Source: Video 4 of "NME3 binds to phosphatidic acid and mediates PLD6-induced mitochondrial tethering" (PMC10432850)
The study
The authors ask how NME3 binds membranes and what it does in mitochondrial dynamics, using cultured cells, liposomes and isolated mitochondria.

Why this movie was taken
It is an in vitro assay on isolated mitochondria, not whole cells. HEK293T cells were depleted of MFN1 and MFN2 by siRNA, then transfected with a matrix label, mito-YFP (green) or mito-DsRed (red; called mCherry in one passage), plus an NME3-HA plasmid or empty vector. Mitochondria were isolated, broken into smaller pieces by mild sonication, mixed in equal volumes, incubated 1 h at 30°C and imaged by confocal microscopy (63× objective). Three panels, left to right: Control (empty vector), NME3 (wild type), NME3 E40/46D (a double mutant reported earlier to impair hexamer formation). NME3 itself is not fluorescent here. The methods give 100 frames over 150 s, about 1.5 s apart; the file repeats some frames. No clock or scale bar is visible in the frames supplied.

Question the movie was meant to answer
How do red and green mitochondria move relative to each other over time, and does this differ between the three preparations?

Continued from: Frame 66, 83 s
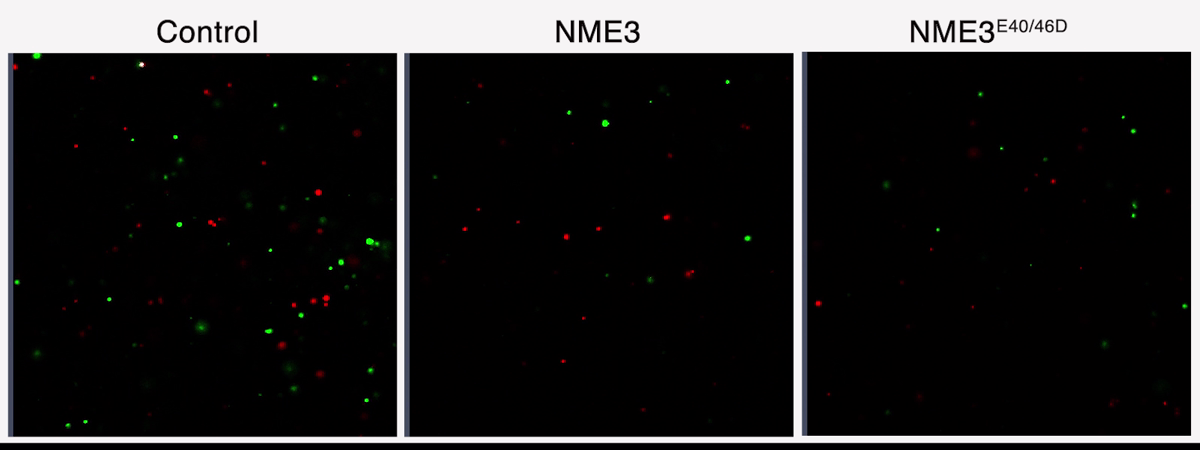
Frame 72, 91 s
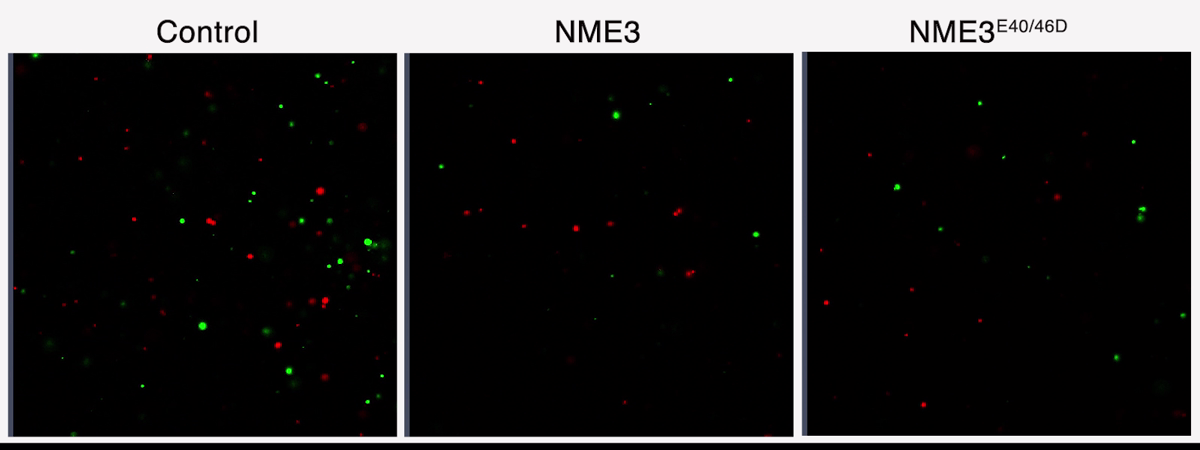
The longest-followed control association loosens here, so mixed contact without added NME3 can last about 15 s. Near the upper edge, the labels overlap at 86 s, adjoin at 87 s, show a narrow gap at 88 s, and at 91 s the mito-YFP partner is a blur still against its mito-DsRed neighbour. It is therefore sinking out of focus or only beginning to part, and matrix mixing gains no support. Elsewhere in the control, a double-label spot at 87 s is mainly mito-YFP by 88 s, with faint mito-DsRed neighbours nearby, as in a passing encounter or stacking in depth.

The NME3 doublet outlasts it. Both labels are bright and overlapping at 85-87 s, adjoin at 88 s, and dim together at 91 s, more than 65 s after the pair was first seen. Its partners have stayed within about half a fragment's width whenever both were in focus, whereas the control pair opened to a full width several times; that is what a short, firm membrane tether would do. A separate NME3 mito-DsRed fragment carries both labels only at 85 s, so added NME3 does not make every overlap durable.

The mutant shows no clear mixed docking; its two close mito-YFP fragments remain neighbours, which could be nonspecific adhesion.

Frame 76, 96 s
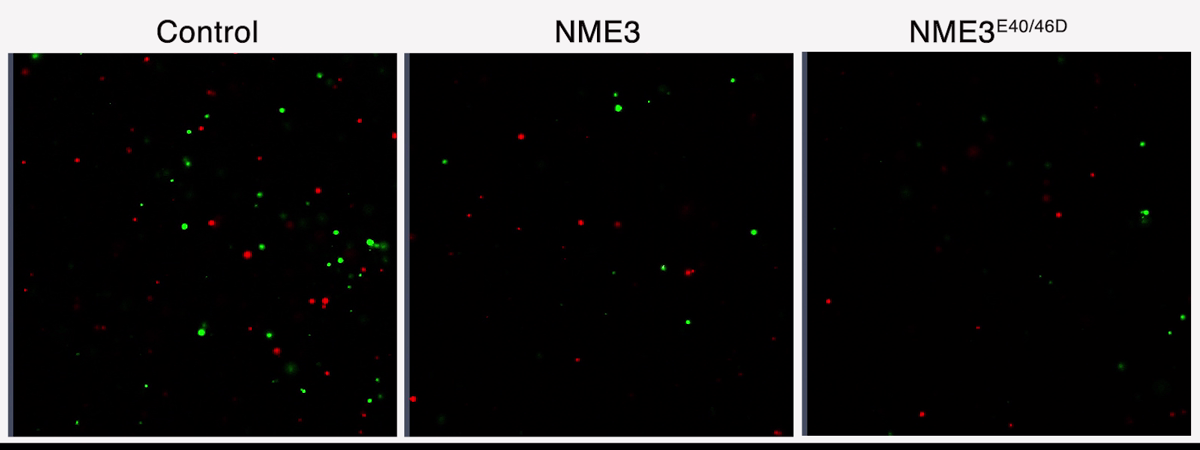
The NME3 doublet comes back into focus once more, still joined. From 94 s its mito-YFP member sharpens with mito-DsRed overlapping one side, and both labels stay superimposed to 96 s, about 73 s after the pair was first seen. It drifts past an adjoining mito-DsRed pair without touching it, so its link is to its own partner and not a general stickiness toward any neighbour.

Thermal encounters in the control stay short or loose. The upper-edge pair is last seen together at 92 s, its mito-YFP member blurring, and only mito-DsRed is left at 94 s. Near the right edge, a small mito-YFP fragment comes into near contact with a mito-DsRed one at 94 s, is barely visible at 95 s, and by 96 s lies across a clear gap. Same-label clumps persist, though one mito-DsRed pair now shows mainly one member, as if its partner had tilted out of focus.

Mutant fragments show no mixed contact, while the two close mito-YFP fragments remain together. Several others have dimmed, probably by leaving focus, so fewer encounters can be scored and their absence is weak evidence of impaired tethering.

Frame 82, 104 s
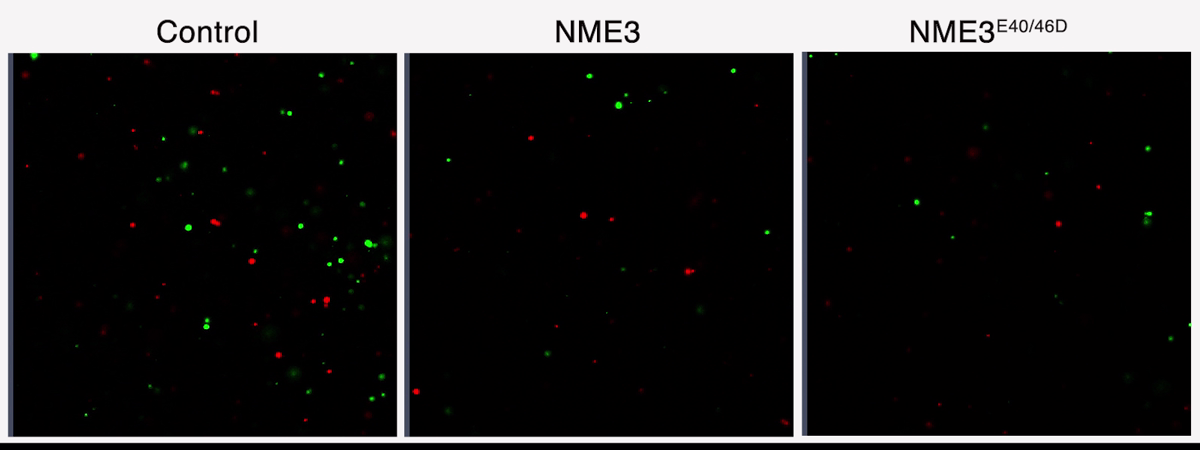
The NME3 doublet leaves the focal plane without visibly coming apart. Mito-YFP and mito-DsRed still overlap at 99 s, about 77 s after the pair was first seen; at 100 s a faint blur remains in the same place and by 103 s nothing does. No partner is left behind in focus, so defocus is likelier than separation, and the full lifetime of the contact is unknown.

Same-label adhesion can also persist, and it needs no added NME3. In the control, the mito-DsRed pair shows both members again from 99 s and keeps them adjoining to 104 s, which supports the earlier idea that one had tilted out of focus. A large control mito-YFP fragment and its smaller neighbour stay close while their orientation changes, as a loosely adhering pair would when jostled by thermal motion; residual mitofusin or nonspecific stickiness could hold either pair.

Mixed contacts in the control are less secure. One mito-YFP fragment drifts closer to a large mito-DsRed one but keeps its gap. Another pair nearly touches at 103-104 s, although its blurred mito-YFP member suggests a different depth.

The mutant shows no clear mixed contact, and its mito-YFP neighbours stay close.

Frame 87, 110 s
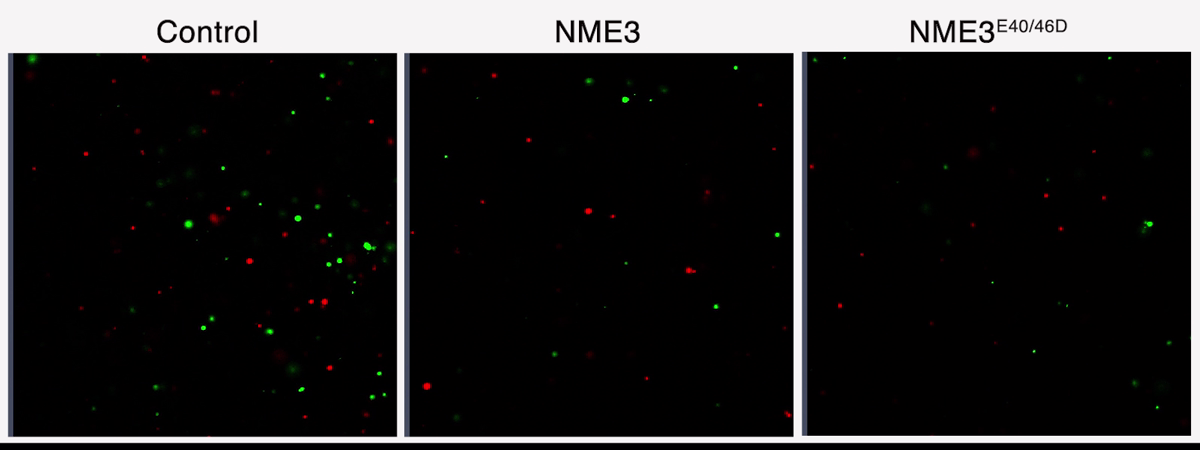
Same-label adhesion proves reversible in the control: two mito-YFP fragments still adjoin at 108 s after changing orientation, then show a clear gap at 109 s that widens by 110 s, with both members in focus. Thermal motion therefore separated them, which fits weak, nonspecific stickiness better than a firm tether and qualifies the earlier impression that same-label pairs are durable. The control's mito-DsRed pair stays together but blurs as a unit, probably by drifting in depth.

Mixed neighbours in the control still do not dock. The mito-YFP fragment approaching a large mito-DsRed one is lost from its side by 108 s. Elsewhere, a blurred mito-YFP fragment keeps nearly the same offset from a small mito-DsRed one, then sharpens at 110 s with the labels still separate; both barely move, so slow diffusion or settling could explain their proximity.

The NME3 preparation and the mutant show no clear mixed contact, so this interval offers no test of NME3 tethering. The mutant's mito-YFP neighbours remain close.

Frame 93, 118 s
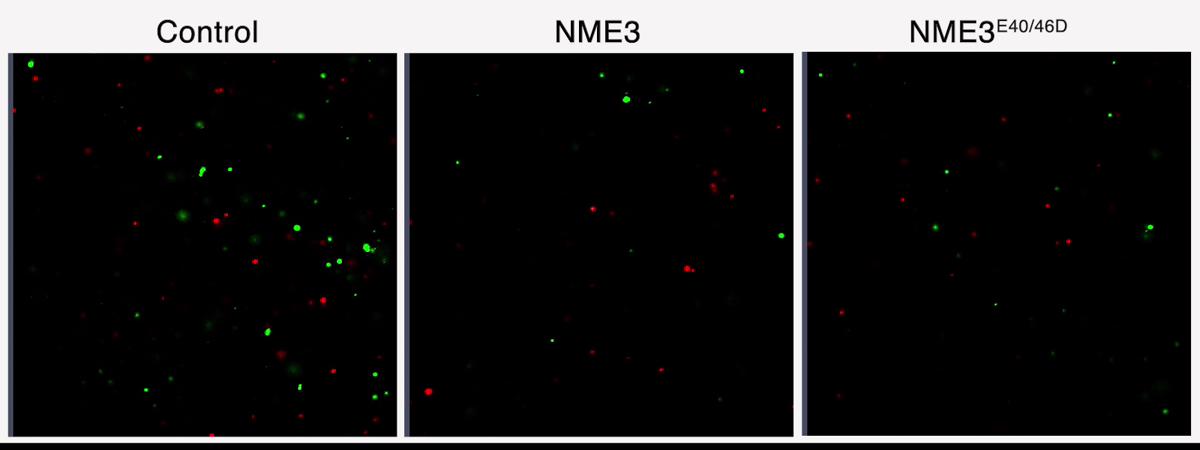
Control membranes form another brief mixed association without added NME3. A small mito-DsRed fragment closes on an elongated mito-YFP particle by 113 s and lies against or almost against its end through 115 s. It dims at 117 s and is gone by 118 s, while the mito-YFP particle stays sharp. Several seconds of closeness fit a diffusive encounter or weak adhesion. The mito-DsRed fragment may have left focus still near its partner, but the labels never merge, so there is no sign of matrix mixing. The mito-YFP particle had already begun turning before this close approach, as thermal rotation would produce.

A second control mito-YFP fragment appears near a mito-DsRed one at 113 s, keeps a clear gap and is lost by 118 s, so the two were probably never docked.

In the NME3 preparation, the adjoining mito-DsRed pair persists and other mito-DsRed fragments gather nearby, but no mixed contact is clear. The mutant shows none either, so this interval again does not test NME3 tethering.

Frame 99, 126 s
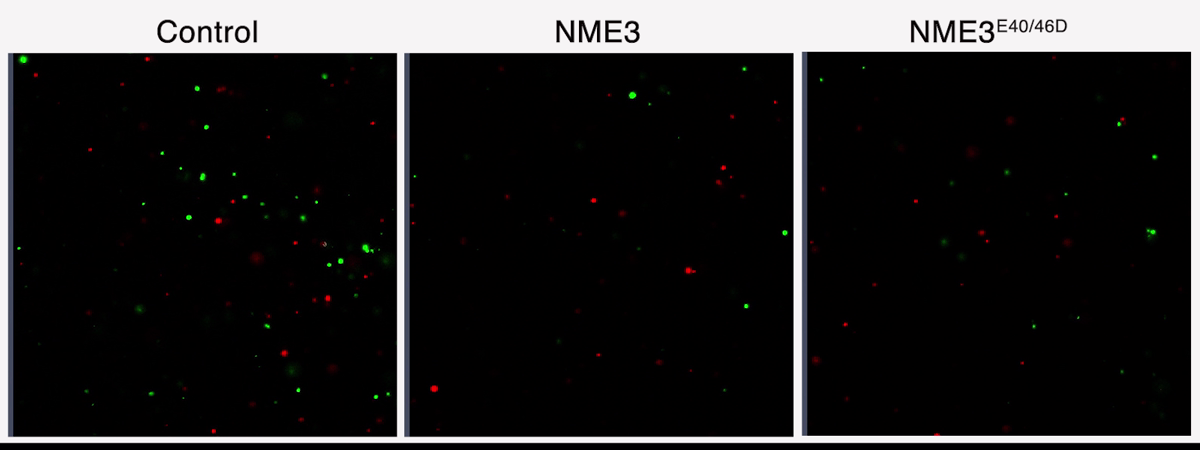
Mutant membranes now form the clearest mixed association seen in that preparation for some time, so impaired hexamer assembly does not abolish close contact. Near the upper right edge, a mito-YFP fragment has a dim mito-DsRed neighbour about a fragment's width away at 118-119 s; mito-DsRed is closer at 121 s, the labels overlap at 123-124 s, and they resolve again about a width apart by 126 s. Approach, a second or two of overlap and parting look like a collision between drifting neighbours, though weak docking could also do it. The labels stay separable, so matrix mixing gains no support.

Control membranes do the same without added NME3. A mito-YFP fragment with a faint mito-DsRed neighbour at 118-119 s becomes doubly labelled at 123 s and remains so, dimming, to 126 s. The elongated mito-YFP particle's mito-DsRed neighbour reappears by 121 s, overlaps its end at 123 s, then draws off slightly by 126 s. The earlier loss at 118 s was therefore probably defocus, and this association may be longer-lived than I judged.

The NME3 preparation shows no clear mixed contact; only its same-label mito-DsRed pair persists.

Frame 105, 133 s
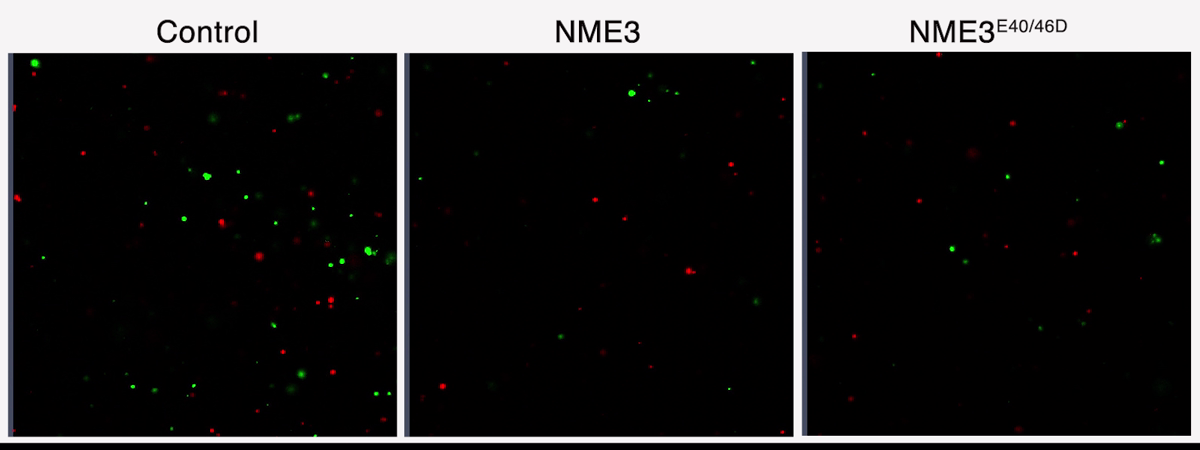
Mutant membranes keep two neighbours close, but no longer overlapped, so the association looks loose. The upper-right mito-YFP and mito-DsRed fragments, which overlapped only at 123-124 s, stay about one fragment's width apart from 127 to 133 s, with both members visible. Adhesion that lets them swing and slow diffusion of neighbours near the glass are both possible; firm docking is not supported, because the labels never close up again.

Control membranes also meet and part. Near the lower edge, mito-YFP and mito-DsRed overlap brightly at 127-128 s, lie side by side at 131 s, and show a clear gap from 132 s, while a tiny mito-YFP fragment comes to lie beside the mito-DsRed one by 133 s. A few seconds of overlap followed by separation in focus fits a diffusive encounter and argues against matrix mixing. A large mito-YFP fragment in the upper corner closes on a mito-DsRed neighbour, touching it by 132 s without clear docking, while an elongated mito-YFP cluster reveals a third lobe, by rotation or by joining.

The NME3 preparation shows no clear mixed contact, so this interval does not favour NME3 tethering.

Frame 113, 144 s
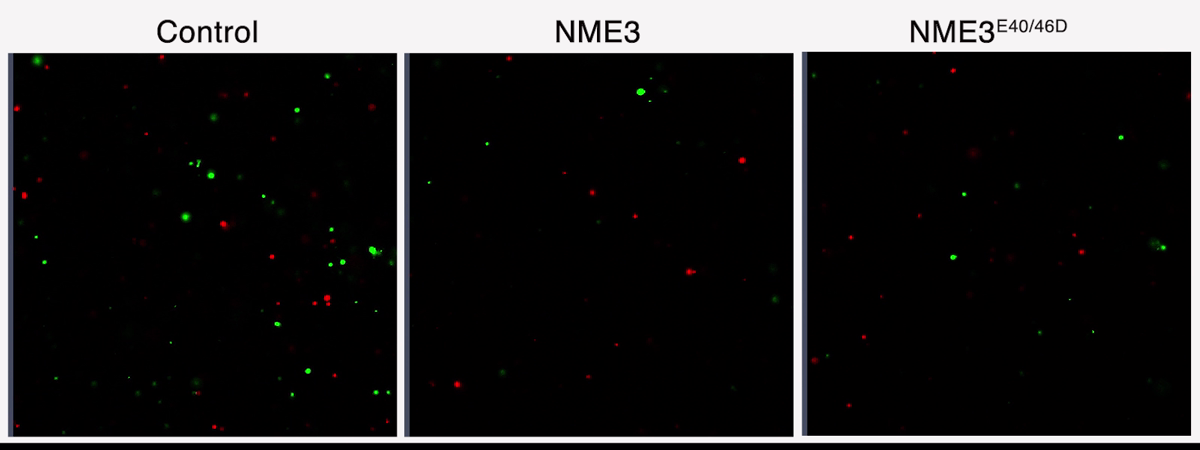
Mutant membranes separate in view: the upper-right mito-YFP and mito-DsRed fragments, about one width apart at 133 s, are farther apart at 135-137 s with both still visible, and the gap is larger again at 140 s as mito-DsRed dims. Their overlap had lasted only a second or two and their closeness roughly 15-20 s, which fits loose or chance association. Another mito-YFP and mito-DsRed pair lies close together near the mutant's left edge at 141-144 s, with a narrow gap.

In the control, the lower-edge neighbours behave as loosely. The larger mito-YFP fragment keeps drawing away from mito-DsRed and then blurs, while the tiny mito-YFP fragment beside it closes and nearly overlaps it at 142-144 s. In the upper corner, the mito-DsRed fragment that has hovered beside a large mito-YFP one overlaps its edge at 141-142 s and is clearly apart at 144 s. These encounters fit weak adhesion or slow diffusion of crowded neighbours. The mito-DsRed pair remains together.

The NME3 preparation keeps its mito-DsRed pair but shows no mixed contact, so a difference in tethering gains no support in this interval.

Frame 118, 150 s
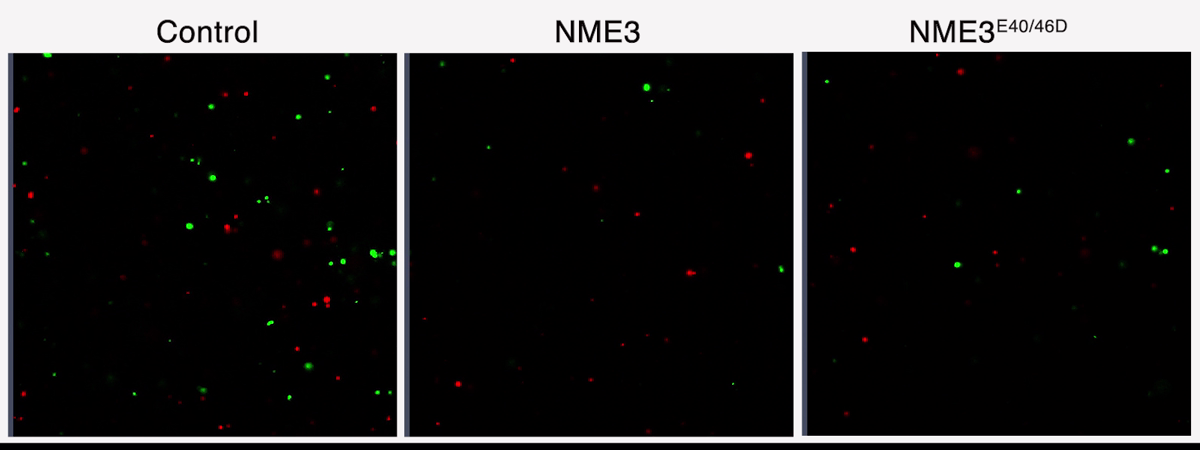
Thermal motion still governs the fragments as recording ends, and only same-label contacts form or hold clearly. In the control, two small mito-YFP fragments close on each other and adjoin by 149 s, then appear with a third at 150 s. An elongated mito-YFP particle looks round at 147 s and two-lobed at 149-150 s, as expected if two adhering fragments tumble from end-on to side-on. The mito-DsRed pair also remains together.

The mutant's left-edge mixed pair keeps a gap to 149 s, and its mito-DsRed member is lost by 150 s, so it probably never docked. Its mito-YFP neighbours stay together. The NME3 preparation shows no mixed contact.

Across the movie, the NME3 doublet, followed through spells out of focus from 22 to 99 s, is the best evidence for tethering without matrix mixing. Its labels never parted by more than about half a fragment's width while both were in focus. The closest control pair lasted about 16 s and the mutant's corner pair at least 10 s, both with labels swinging apart. That fits NME3 tethering, but it is one doublet in sparse fields, so it cannot establish the effect or show that normal hexamers are required.

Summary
Sonicated mitochondrial fragments, freed from cytoskeleton and motors, moved here by Brownian motion and shared flow. Mito-YFP and mito-DsRed mark their matrices, so linked outer membranes should appear as adjoining labels travelling together. At 0 s most fragments were separate and single-labelled despite the hour of mixing. In the NME3 preparation, a mixed doublet came into focus at 22-23 s, apparently already joined. It drifted with its neighbours, resolved into two ends at 35 s, rotated by 44 s, blurred at 56-72 s along an unbroken faint path, and sharpened again at 74-77, 81-88 and 94-99 s before leaving focus at 100 s. Its labels repeatedly overlapped and re-resolved, which fits docking with distinct matrices. Control fragments also met, mostly for seconds; the longest close association (76-92 s) swung between overlap and a fragment's width apart. A mutant corner pair touched from 26 to 36 s before crossing the field's edge, and another overlapped at 123-124 s and parted by 135-140 s. At 150 s fragments still diffused, and some same-label pairs persisted.

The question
The movie answers this partly. In all three preparations most mito-YFP and mito-DsRed fragments moved independently, apart from shared drift, and mixed encounters were about as frequent as chance overlap of the two labels would give: 22 against 21 expected in the control, 5 against 4 with NME3, 3 against 3 in the mutant. What differed was one contact. The NME3 doublet moved as one for about 77 s, its label centres within half a fragment's width whenever both were in focus, longer and tighter than any mixed pair in the control or mutant. That direction fits NME3-dependent tethering weakened by the mutation. It is not clear evidence: it rests on one doublet, its identity through 56-72 s depends on a faint track, densities differ, defocus and the field's edge cut tracks short, and another NME3 contact (51-53 s) parted within seconds. No new NME3 contact was seen to form and hold. The movie shows no clear matrix mixing.

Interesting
1. The NME3 doublet reoriented many times while remaining together, its labels re-resolving at 35, 44, 51 and 76 s. Docking may stall before fusion, perhaps because mitofusins are depleted; in isolated yeast mitochondria, mitofusin GTP hydrolysis builds a docking ring and then triggers outer-membrane fusion (PMC4929004). I am fairly sure of docking, but cannot exclude outer-membrane fusion or a pair left joined by incomplete breakage. Outer-membrane and matrix dyes, with electron microscopy, would separate these.

2. Contact tightness may report tethering better than contact itself. The doublet's labels stayed locked, whereas control and mutant neighbours lasting 10 s or more opened and closed. E40/46D weakens the interface between two NME3 trimers (PMC10938004), so a looser or shorter-lived bridge is plausible, but the mutant pairs looked no different from the control's. Confidence is low. Three-dimensional tracking of many pairs at matched density and NME3 expression would test it.

3. Same-label control fragments adhered without added NME3: a large mito-DsRed fragment kept a smaller companion from about 64 s onward, while two mito-YFP fragments separated at 109 s. Residual mitofusin, nonspecific stickiness or incomplete breakage could explain this. I am confident of the association, not its cause. Varying salt, adding protease, or using double-knockout cells would test it.

